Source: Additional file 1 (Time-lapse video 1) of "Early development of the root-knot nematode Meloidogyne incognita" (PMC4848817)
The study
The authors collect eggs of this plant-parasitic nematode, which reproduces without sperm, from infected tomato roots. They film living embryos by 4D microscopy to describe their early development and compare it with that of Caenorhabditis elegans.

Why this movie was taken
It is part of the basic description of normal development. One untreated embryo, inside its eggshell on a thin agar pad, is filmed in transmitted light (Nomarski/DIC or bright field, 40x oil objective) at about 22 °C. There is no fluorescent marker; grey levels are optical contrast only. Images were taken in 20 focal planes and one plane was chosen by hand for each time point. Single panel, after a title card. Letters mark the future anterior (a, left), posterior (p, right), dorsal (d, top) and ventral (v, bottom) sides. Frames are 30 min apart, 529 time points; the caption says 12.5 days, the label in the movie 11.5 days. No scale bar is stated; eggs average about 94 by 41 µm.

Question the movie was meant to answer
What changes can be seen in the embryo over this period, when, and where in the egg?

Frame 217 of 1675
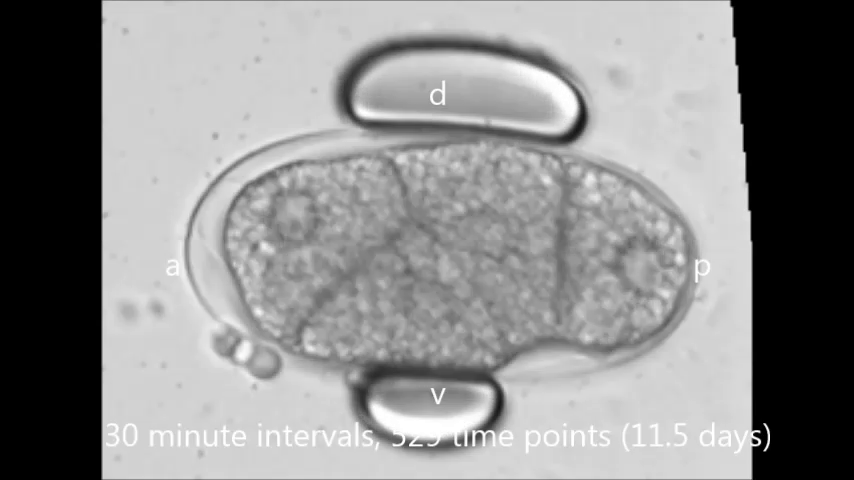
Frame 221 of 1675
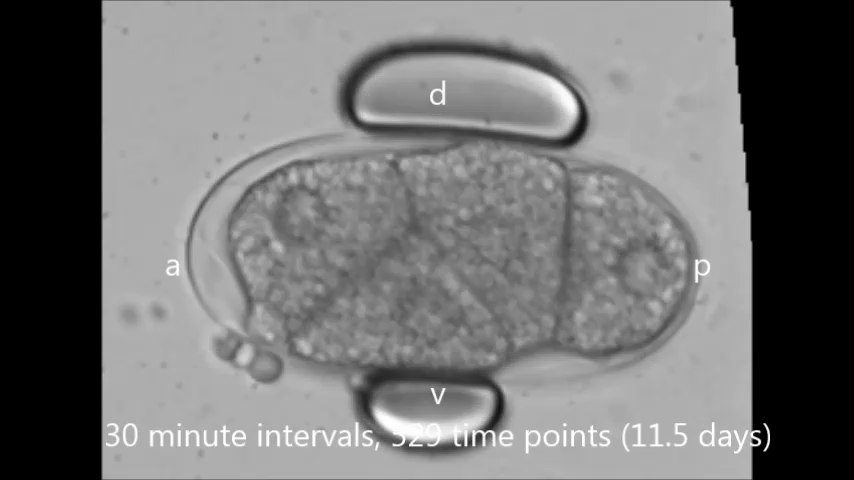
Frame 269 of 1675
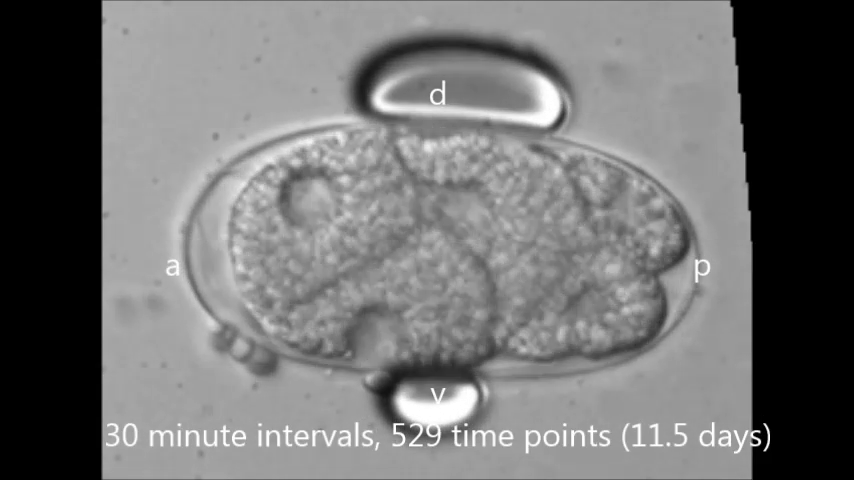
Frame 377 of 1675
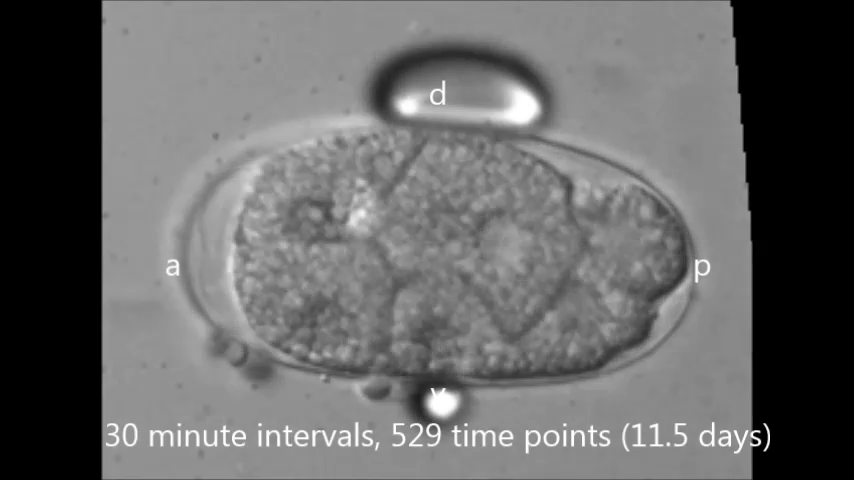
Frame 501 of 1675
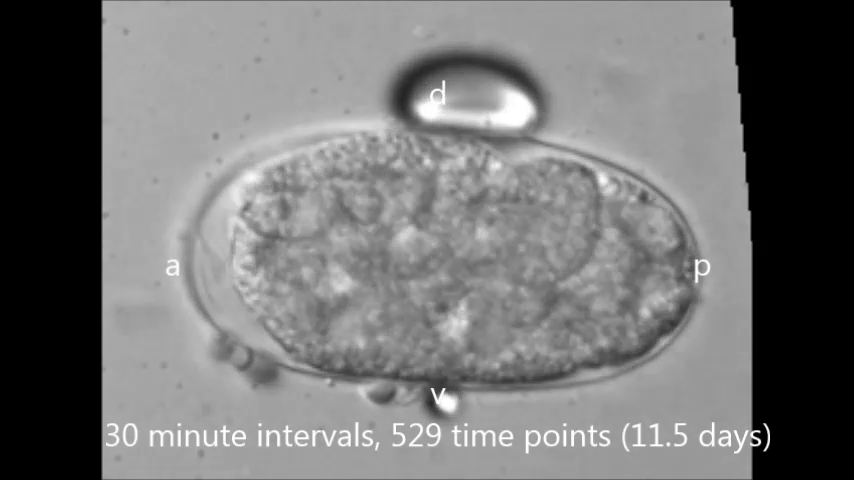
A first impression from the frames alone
One cell stays undivided for roughly 55 h while every other early lineage divides, making it a candidate germline or fate-delayed cell. Frames: the dorsal cell keeps one nucleus and one smooth outline in 345, 377, 392 and 439. In 487 a single bright patch lies where its nucleus was. By the notes it is born at about 11.5 h, and its mitosis is suspected only just before frame 501. At 3 movie frames per image that is a cycle of about 55 h, against roughly 19 h for the two anterior-derived cells and 14-15 h for the posterior-pole cell. It ends up as the largest cell and wedges ventrally between its neighbours. The notes record that it waits but do not treat the length of the wait as a clue to fate. Established: nematode germline precursors usually cycle more slowly than somatic sisters. Inference: the slow cell may be the germline cell, so the posterior-pole cell that divides first would be its somatic sister and germline polarity would be reversed relative to the C. elegans P1 division. Alternatively, it is an EMS-like cell with an unusually long cycle.

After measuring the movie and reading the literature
The "undivided" cell probably divided at 32 hours
In the one root-knot nematode embryo filmed, the large cell said to stay undivided for 55 hours probably divided after about 21 hours together with its neighbours, and what was followed afterwards is probably one of its daughters in a long cell cycle that the neighbouring cells share.

This rests on one division in one embryo in one focal plane. The decisive test, following both daughters through other planes at frames 286-292, cannot be run from this movie.

The first reader saw a large cell with one nucleus in frames 345 to 487, knew that the third cell of the four-cell row is born near frame 160, and joined the two into one 55 h cycle. Between the frames cited lies a burst of division at 277-298. A nuclear rim sits near x 465 in 8 of 8 sampled frames 256-277, and near x 507 in 10 of 14 frames 292-331. At 286 a notch opens in the dorsal surface inside the cell's span. A dark line then stays at x 463-466 until about 334, with depth rising from -9.9 to -17.3 while a control band does not deepen. The cell's old front border moves forwards instead, and a new nucleus lies between the two, traceable to about frame 484. I read this as EMS dividing after about 21 h, near the 19 h of its anterior neighbours, with the later cell being its posterior daughter, E.

Some measurements do not help this reading. A second nucleus detector missed the re-formed nucleus in 14 of 14 frames. The new line fades from the measured band after 337, and the posterior cell keeps 77% of the parent's area in this plane. Seven visible cells fit either history. So I give the division 88%, and an undivided EMS about 10%.

Either way, the germline reading has no support. Of four other large nuclei followed from about 307 to 481, none visibly divides, so the wait is shared. The paper's tree shows the same: EMS divides at about 54 h, just after the AB daughters, and MS, E and the AB granddaughters then wait until about 104-109 h. Text and Table 1 agree on the order, and Fig. 8f shows EMS in metaphase at six cells. The movie's times fit that tree with a scale of 0.61, though the fit is weak evidence and the posterior-pair division is off it (about 0.68). The smaller pole cell behaves as the paper's P2. Those germline labels rest on size, position and cleavage, without a marker. A comparative survey places this species' polarity reversal in P2, not P1.

The cause of the long shared wait and the fate of any cell are untested here. The finding is most likely two generations read as one across a sampling gap, and nothing new remains.

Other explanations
(1) EMS stayed whole, was squeezed backwards and lost its nucleus from the plane for a few frames, and the anterior-mid cell is an AB daughter. For: AB cells cleave in the same ~1.5 h, 7 visible cells fit, posterior cell keeps 77% of in-plane area, one plane. Against: notch opens inside the EMS span, the old border moves forwards, and the paper has EMS dividing just after the AB daughters. ~10%.
(2) Germline precursor with reversed P1 polarity. For: only the supposed long cycle. Against: even on the single-cell reading, the waiting is shared by 4 of 4 other followed nuclei for most of the interval, and the smaller pole cell behaves as the paper's P2. In Fig. 5 a long cycle does not mark the germline: P3 ~31 h, C ~75 h, third-round AB, MS and E ~50-55 h. No germline marker exists in the movie. ~1%.
(3) A change of focus drew a false boundary. For: plane picked by hand. Against: bubble and shell look much the same at 277-298 and the line lasts for 16 sampled frames. ~1-2%; it would not rescue the germline reading.

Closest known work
Nearest: PMC4848817, the source (opened): same cells and same division order, EMS then MS and E with a long shared cycle; it contradicts the claim that the cell stays undivided. Nothing is left as new. PMC3195109 (opened on passages): places M. incognita in a cleavage type with polarity reversal in P2, not P1. PMC10949086 (opened on passages): fast and slow lineages in nine nematodes; general background only.

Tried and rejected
Area as a division test (77% and 51% of the parent's in-plane area): not volumes, does not support halving, reported as contrary. Granule-free-disc detector: good before 274, fails afterwards (0 of 14), reported. Cell counting at ~301-331: 7 cells fit both readings. Frame-by-frame tracing of the anterior-mid nucleus: continuous from ~295 to ~484 but not through cleavage at 286-292. Timing fit: supportive but weak. Second movie: cannot test. The d/v letters place this cell dorsally, whereas the paper's text and Fig. 3 place EMS ventrally; not resolved. Three literature searches found no other M. incognita lineage paper.

